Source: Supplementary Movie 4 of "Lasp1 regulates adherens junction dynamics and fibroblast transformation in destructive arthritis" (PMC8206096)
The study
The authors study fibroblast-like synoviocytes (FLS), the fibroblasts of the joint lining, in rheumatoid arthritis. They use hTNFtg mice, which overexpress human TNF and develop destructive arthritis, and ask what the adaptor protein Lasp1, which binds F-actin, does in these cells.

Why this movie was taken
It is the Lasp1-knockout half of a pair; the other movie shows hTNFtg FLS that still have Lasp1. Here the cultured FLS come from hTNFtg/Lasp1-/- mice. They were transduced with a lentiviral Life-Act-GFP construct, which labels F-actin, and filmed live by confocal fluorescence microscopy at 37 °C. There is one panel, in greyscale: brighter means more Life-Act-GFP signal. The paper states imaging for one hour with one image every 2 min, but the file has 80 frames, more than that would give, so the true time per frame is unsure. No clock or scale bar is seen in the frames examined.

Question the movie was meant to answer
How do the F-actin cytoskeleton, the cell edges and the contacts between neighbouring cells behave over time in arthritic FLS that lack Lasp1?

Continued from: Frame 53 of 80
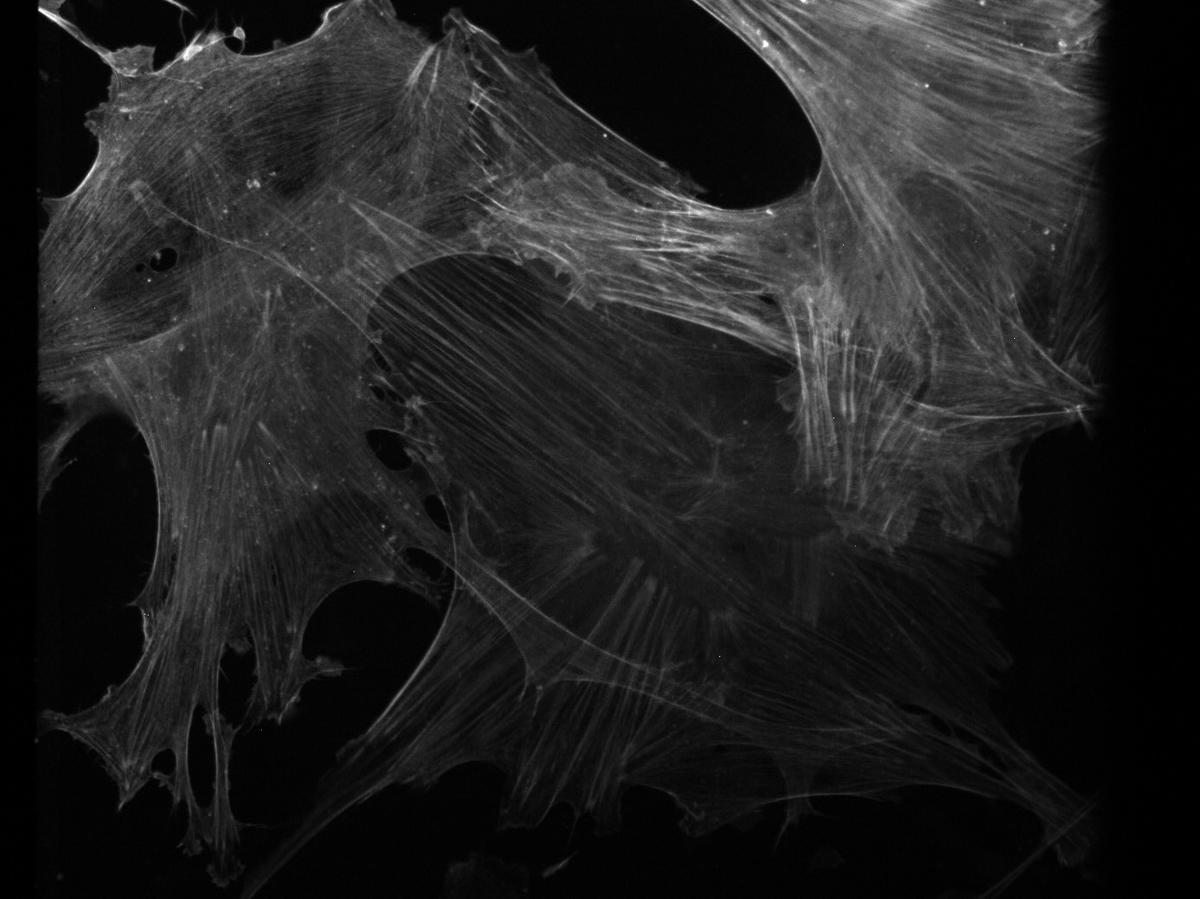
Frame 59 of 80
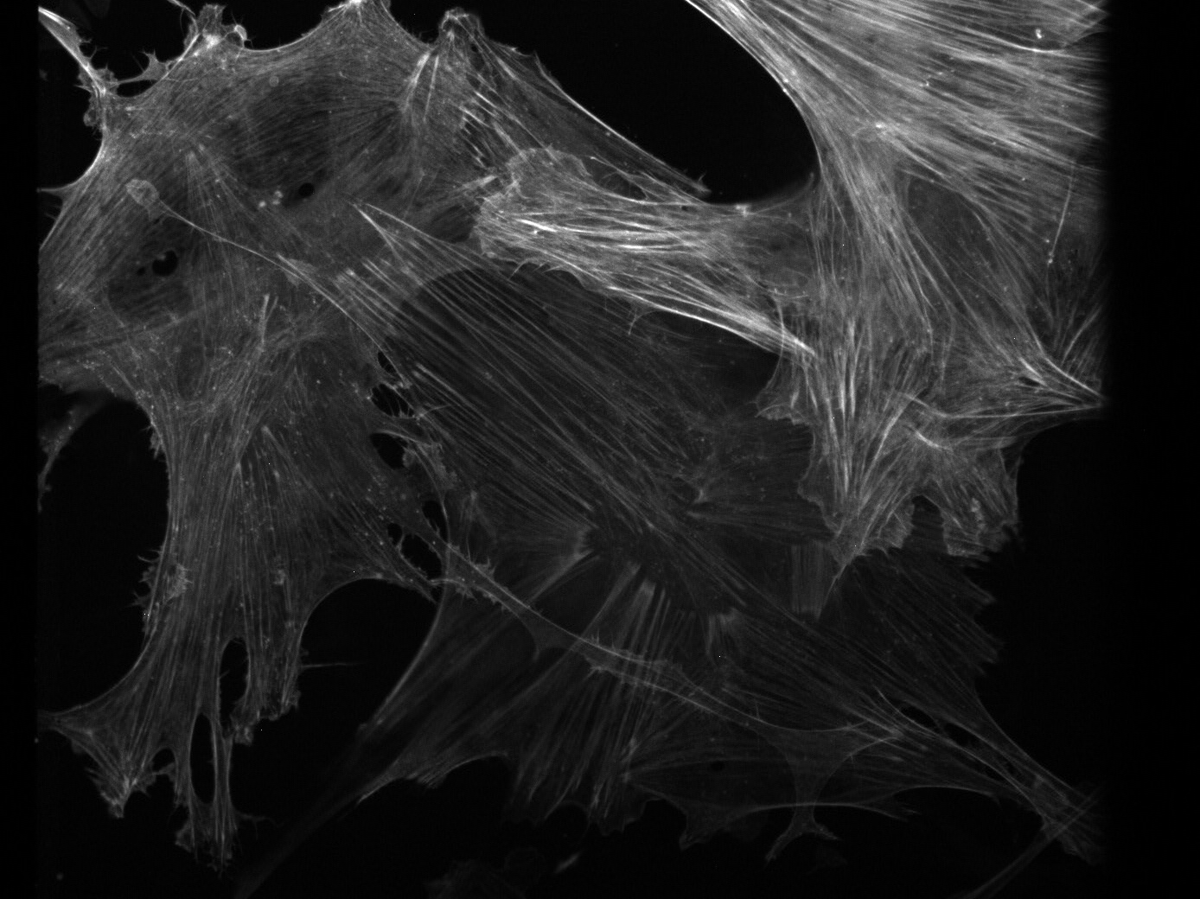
The downward lobe is rebuilding its contractile scaffold while sending out a new protrusion over the cell beneath. A small ruffled fan on its side, facing the sideways lobe, enlarges between frames 55 and 57 and then broadens. Beside it, the lobe's outermost parallel bundles fade and the remaining ones converge on a pointed tip by frames 58–59, probably because some adhesions release and tension shifts to others. The actin patch at the lobe's base persists through frame 58, then disperses, fitting another dorsal ruffle.

The sideways lobe keeps a rounded lamellipodium at its front but gains little ground, and its lower margin smooths along strengthened-looking bundles. Fibres sharpen in several cells at once, so focus may account for part of that gain.

A second perforation opens in the left-hand cells at about frame 56, again inside a dim oval crossed by fine fibres, and grows to a round opening by frame 59. The first stays open at a similar size. Thin, sparsely fibred cytoplasm may be prone to this. The slender process regains a small fan, making its earlier collapse reversible. The forked cell draws in a side tip, leaving a thin thread, and central-border holes remain crossed by tethers.

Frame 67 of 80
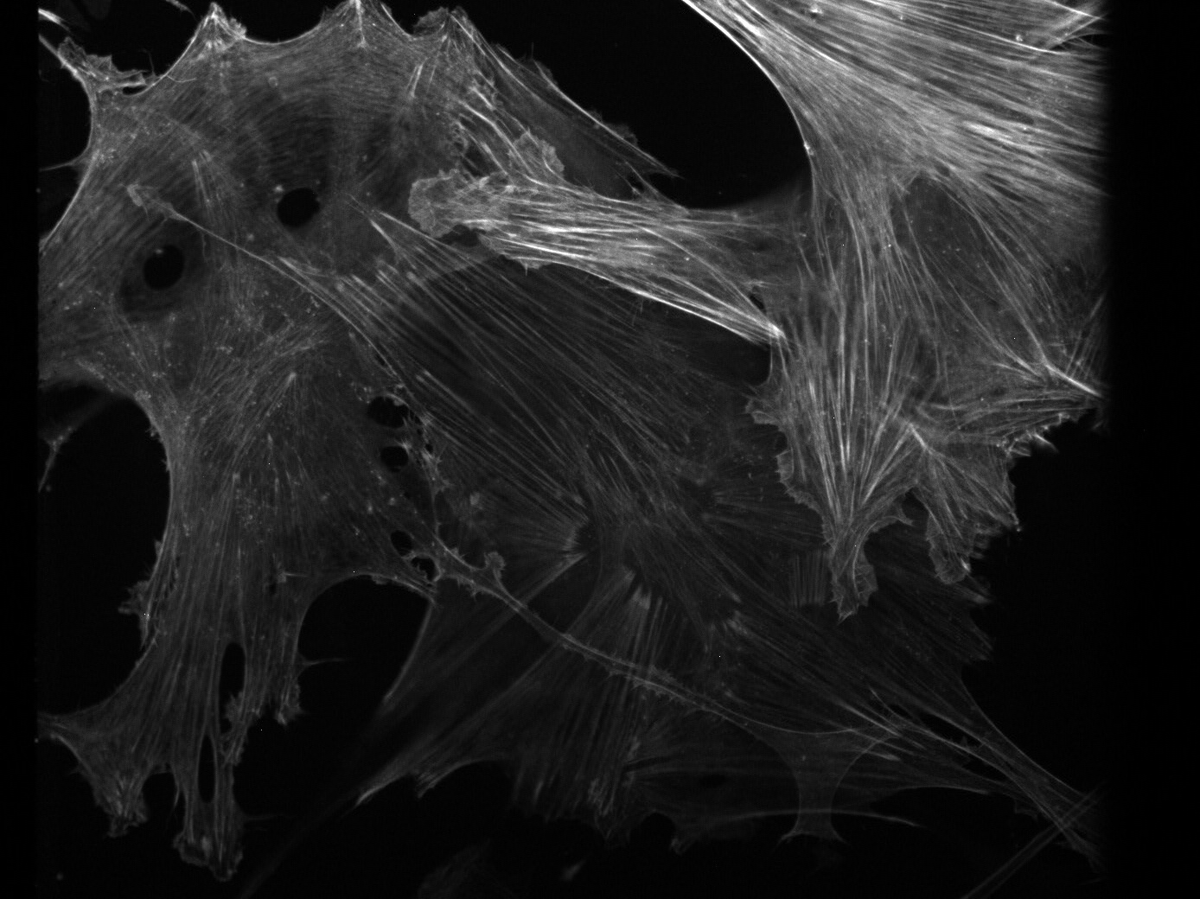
The sideways lobe makes its clearest advance so far, after first pulling in: its broad front thins by frame 62, then new lamellipodia open from frame 63 and one pushes well over the upper-left cell by frame 67. The anchored end of its lower bundle slides toward this front by frame 62 and then holds, as a hole opens beside it and later narrows. Traction probably drags the lobe's base until adhesions regain grip. The upper-left cell's pointed strand along the gap shortens meanwhile, so its margin retreats as the lobe advances.

The downward lobe's tip opens from a point into a lamellipodium, while its side fan peaks near frame 63 and breaks into ragged ruffles. Fibres now run with little interruption from the large stress-fibre cell into this lobe, more closely aligned than at frame 59, so the lobe is probably part of that cell, unless overlapping fibres merely line up.

Both perforations in the left-hand cells enlarge, about fourfold and tenfold in area since frame 59. Their interiors match cell-free gaps and no fibres cross them, which favours openings over nuclei cut by the focal plane; large vacuoles remain possible. Central-border holes round up but remain open.

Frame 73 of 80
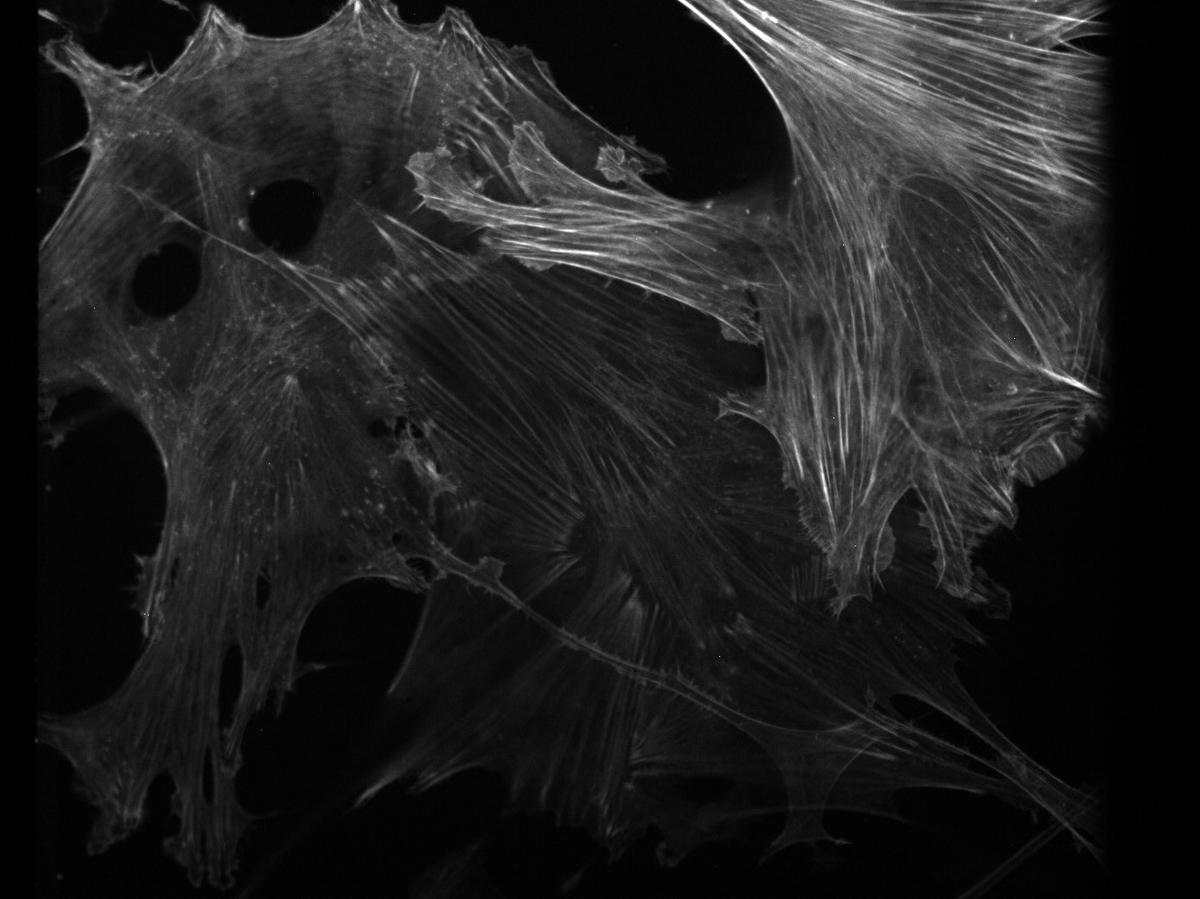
The sideways lobe loses the rear anchorage of its lower bundle, so the grip it regained by frame 67 was only temporary. The neighbouring hole stretches through frame 71, its lower border thinning to strands that part by frame 72, and the bundle's end draws back. A small ruffle then grows from the freed edge, suggesting that protrusion quickly follows adhesion release. The lobe's front gains no net ground and splits into narrow, curved branches. A bright ruffle also opens where the lobe's gap-facing rim meets the upper-left cell's strand; its strong label suggests that it belongs to the lobe.

The downward lobe's side fan spreads until frame 69, then shrinks to a spike, while a ribbed, folded sheet grows along its opposite, open margin. The lobe therefore redirects its protrusion.

Ruffled actin narrows the central-border holes, although an earlier refilling failed. The slender process loses its fan again. The two perforations in the left-hand cells widen together, each three- to fourfold in area since frame 67. Their near-equal pace suggests a shared cause, such as stretching of neighbouring thin cytoplasm or light damage. The lower one spreads into its dim oval, displacing the fine fibres that crossed it.

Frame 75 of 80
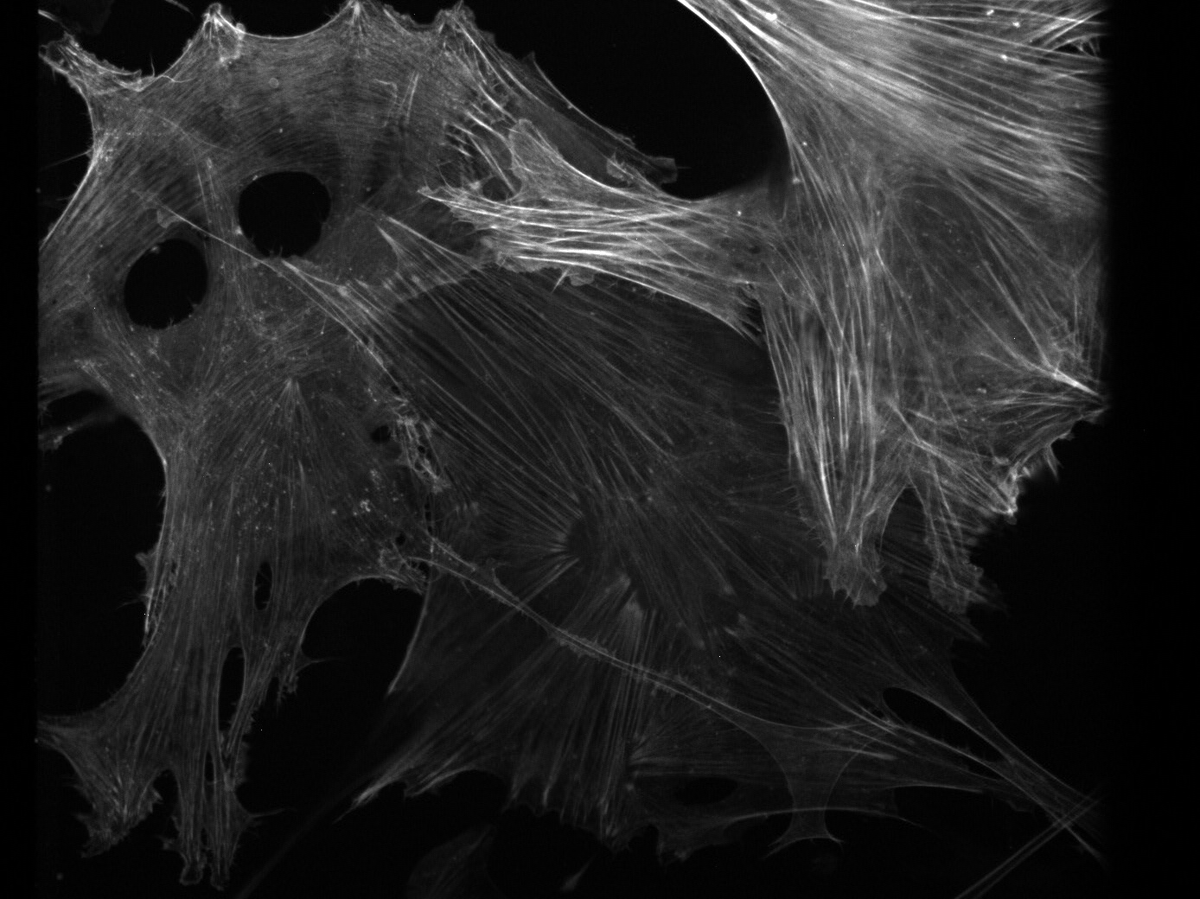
The strongly labelled material switches from protruding to pulling at most of its exposed margins. The sideways lobe folds its front branches back to a pointed bundle end. At its base, the ruffle on the freed edge disappears by frame 74, leaving frayed bundle ends, so that protrusion probably never secured new adhesions. The downward lobe's side fan, already a spike, is fully withdrawn by frame 75, and the ribbed sheet on its opposite margin crumples to a spiky rim. Its two lower tips stay spread as small lamellipodia. The bright ruffle at the gap rim collapses by frame 74, but a smaller ruffle and a thin sheet reopen there at frame 75. The central border keeps a lacy, incomplete closure.

Stress fibres sharpen across several cells, partly because focus probably moved. The two perforations each widen by about half in area in two frames and stay as dark as cell-free areas even in this sharper plane, with no basal fibres crossing them. Fine spikes point inward from the lower rim, resembling retraction fibres left behind by a receding cell edge. Both observations favour holes through the cells over large vacuoles.

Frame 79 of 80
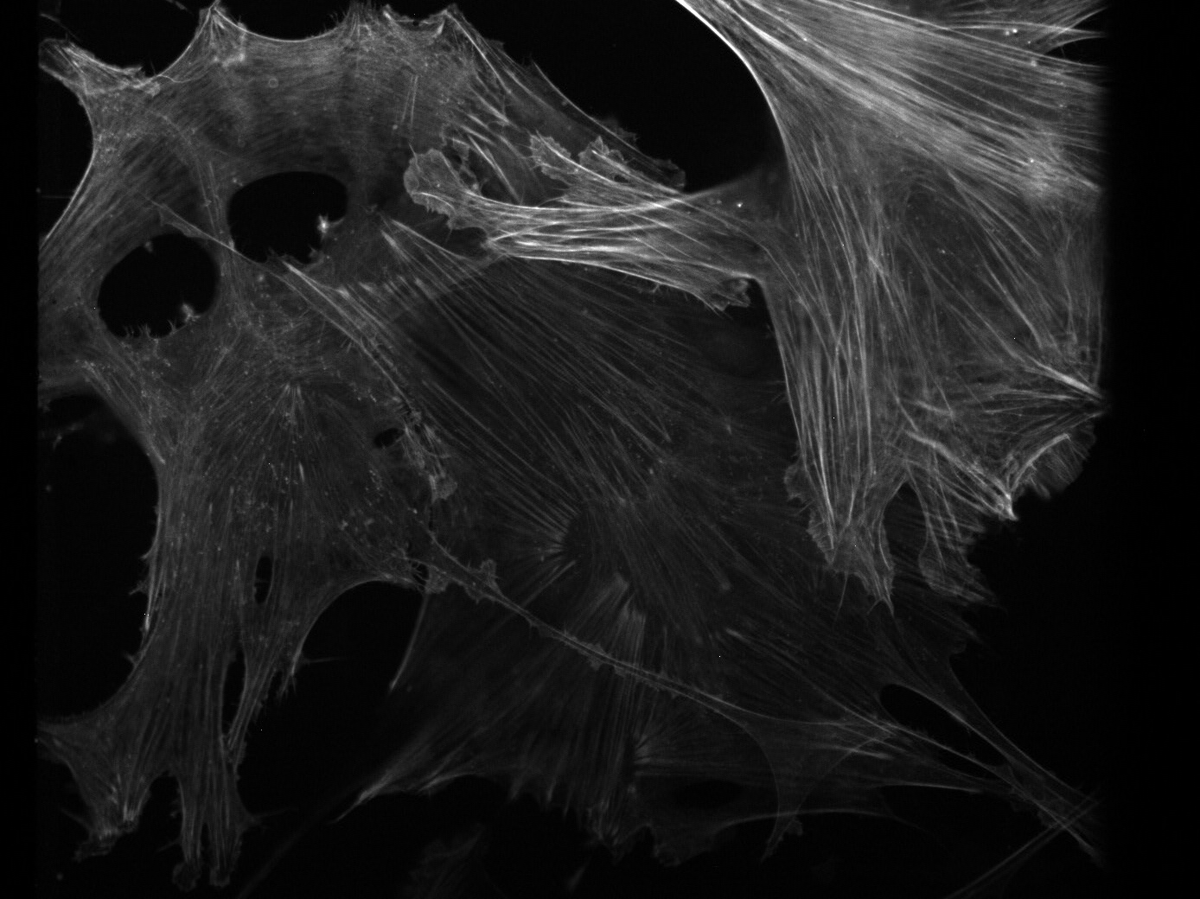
The strongly labelled material swings from pulling back to protruding, restarting almost every margin that had folded. A ruffle appears at the sideways lobe's pointed end by frame 76 and becomes a rounded lamellipodium over the upper-left cell by frame 79, while its upper branch withdraws and is replaced by ragged fans. At the lobe's base, the frayed bundle ends pull away, the gap widens through frames 77–78, and a ruffle then regrows from the freed corner, repeating the earlier sequence of release followed by protrusion. The downward lobe opens a side lamellipodium by frame 78 as its tip folds to spikes, and its open margin rebuilds a ribbed sheet.

The two perforations keep widening, but more slowly, and the upper one stops growing after frame 78. Spikes and then bright ruffles project inward from their rims, as expected of free cell edges, so holes through the cells are now the likeliest reading. In endothelial cells, comparable tunnels widen under membrane tension when actomyosin relaxes, and a rim of actin limits them [PMC5490010]; whether these fibroblasts open theirs in the same way is unknown. An upper central-border hole also widens, so closure there is again incomplete.

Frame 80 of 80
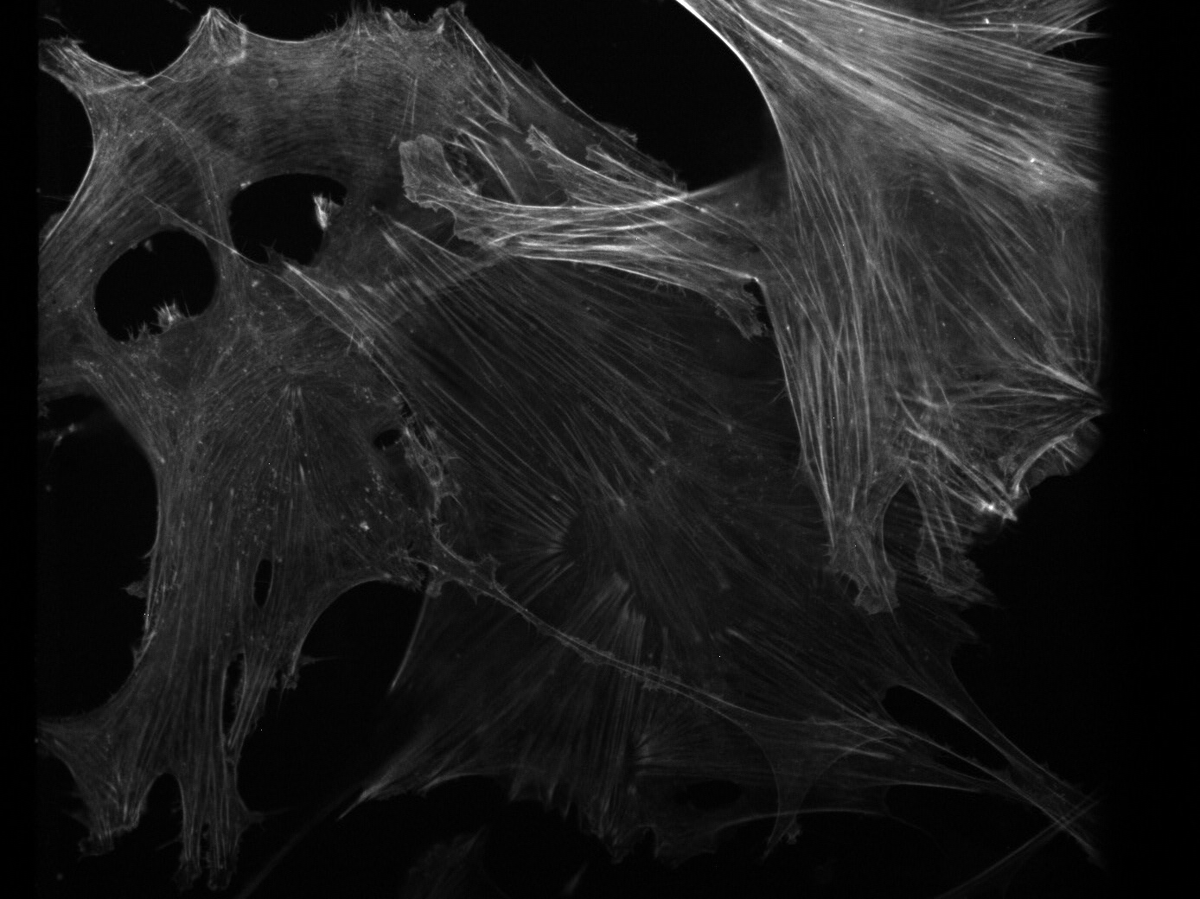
The cells end the movie still turning over their edges, with protrusion and withdrawal side by side. The sideways lobe's lamellipodium broadens over the upper-left cell and spreads along its lower side past the bundle ends, while its upper fans shrink. The ruffle from the freed corner lengthens. The downward lobe loses its new side lamellipodium as its spiky tip reopens into a small sheet, and the ribbed sheet on its open margin contracts, so these gains are again brief.

Inside both holes, the rim ruffles grow into brighter tufts. The upper hole's open area falls by about a tenth as its tuft pushes in, while the lower hole stops widening. In endothelial cells, lamellipodium-like extensions close such tunnels [PMC5490010]; here, closure may be starting, but one frame cannot establish it. The ruffle at the central border collapses into lacy strands, leaving that separation unresolved.

Across the movie, the central Lasp1-deficient cell keeps its stress fibres within about 10° of their starting angle, while the left-hand and strongly labelled cells rebuild theirs, and edges cycle as contacts overlap, slide or part. Only comparison with the Lasp1-positive cells can show which behaviours depend on Lasp1.

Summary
These arthritic synoviocytes combine contractile stress fibres with restless edges. Actin polymerisation drives lamellipodia and ruffles, while myosin presumably tightens fibres anchored at focal adhesions. Timing is uncertain, so I give frames. At frame 1, cells overlap across long stress fibres. Through frame 27, the strongly labelled sideways lobe crawls over its neighbours, while the upper-left cell's spiky strands and the central gap's lamella withdraw. The upper-left cell's overlap then retracts, exposing the central cell's fibres inside a smooth rim by frame 31. The lobe stalls by frame 36, crosses that cell's folded margin by frame 53 and advances clearly again at frames 63–67. Its rear bundle detaches by frame 73, most of its margins fold by frame 75, and many protrude again by frame 79. The central cell's fibres stay within about 10° of their starting angle, whereas those of the left-hand cells re-aim (frames 18–80) and the downward lobe's align with the large cell above (frames 53–67). Two small holes open in the left-hand cells, at frames 33 and 56, and widen rapidly after frame 66.

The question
The movie answers this partly. Without Lasp1, arthritic FLS still build long stress fibres, stable in one cell and rebuilt in others. Their edges alternate between protruding and retracting, often with little net gain (frames 27–43, 73–80). Contacts change by sliding, overlap and separation: the sideways lobe crosses a neighbour (frames 18, 53, 67), while holes along the central border repeatedly open and partly refill (frames 18–80). The paired Lasp1-positive movie also shows stress fibres, retracting arms, ruffles and border holes, so none of these alone marks the knockout; there, two large cells share a seam that stays largely closed, despite gaps. That is one field each, and the files' frame intervals are unclear, so rates cannot be compared. Whether any contact is a true junction cannot be told from Life-Act-GFP. Junction markers and measurements over many cells are needed.

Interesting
The two holes begin inside dim ovals crossed by fine fibres, match cell-free gaps in darkness, then widen together before gaining inward spikes and actin tufts. The upper one narrows slightly at frame 80. I am fairly confident they are openings; vacuoles, cells separating or light damage remain possible. In endothelial cells, relaxed actomyosin favours such tunnels and lamellipodium-like extensions close them [PMC5490010]. Mild myosin inhibition should enlarge the holes if that holds here, but shrink them if contraction pulls them open. Membrane and nuclear dyes with z-stacks and lower light are needed too.

At the lobe's base, a ruffle follows bundle release twice (frames 71–73 and 77–80). Falling tension may locally activate Rac. Confidence in the sequence is fair, in the cause low. Laser-cutting single bundles with paxillin and a Rac biosensor would test it.

The sideways lobe travels over its neighbour, whereas the slender process repeatedly loses and regains its fan (frames 18–73). Contact response may depend on adhesion strength or on whether a process lies above or below its neighbour. Confidence is low. Two-colour mixed cultures with cadherin-11 and paxillin markers, imaged in z, would test this.

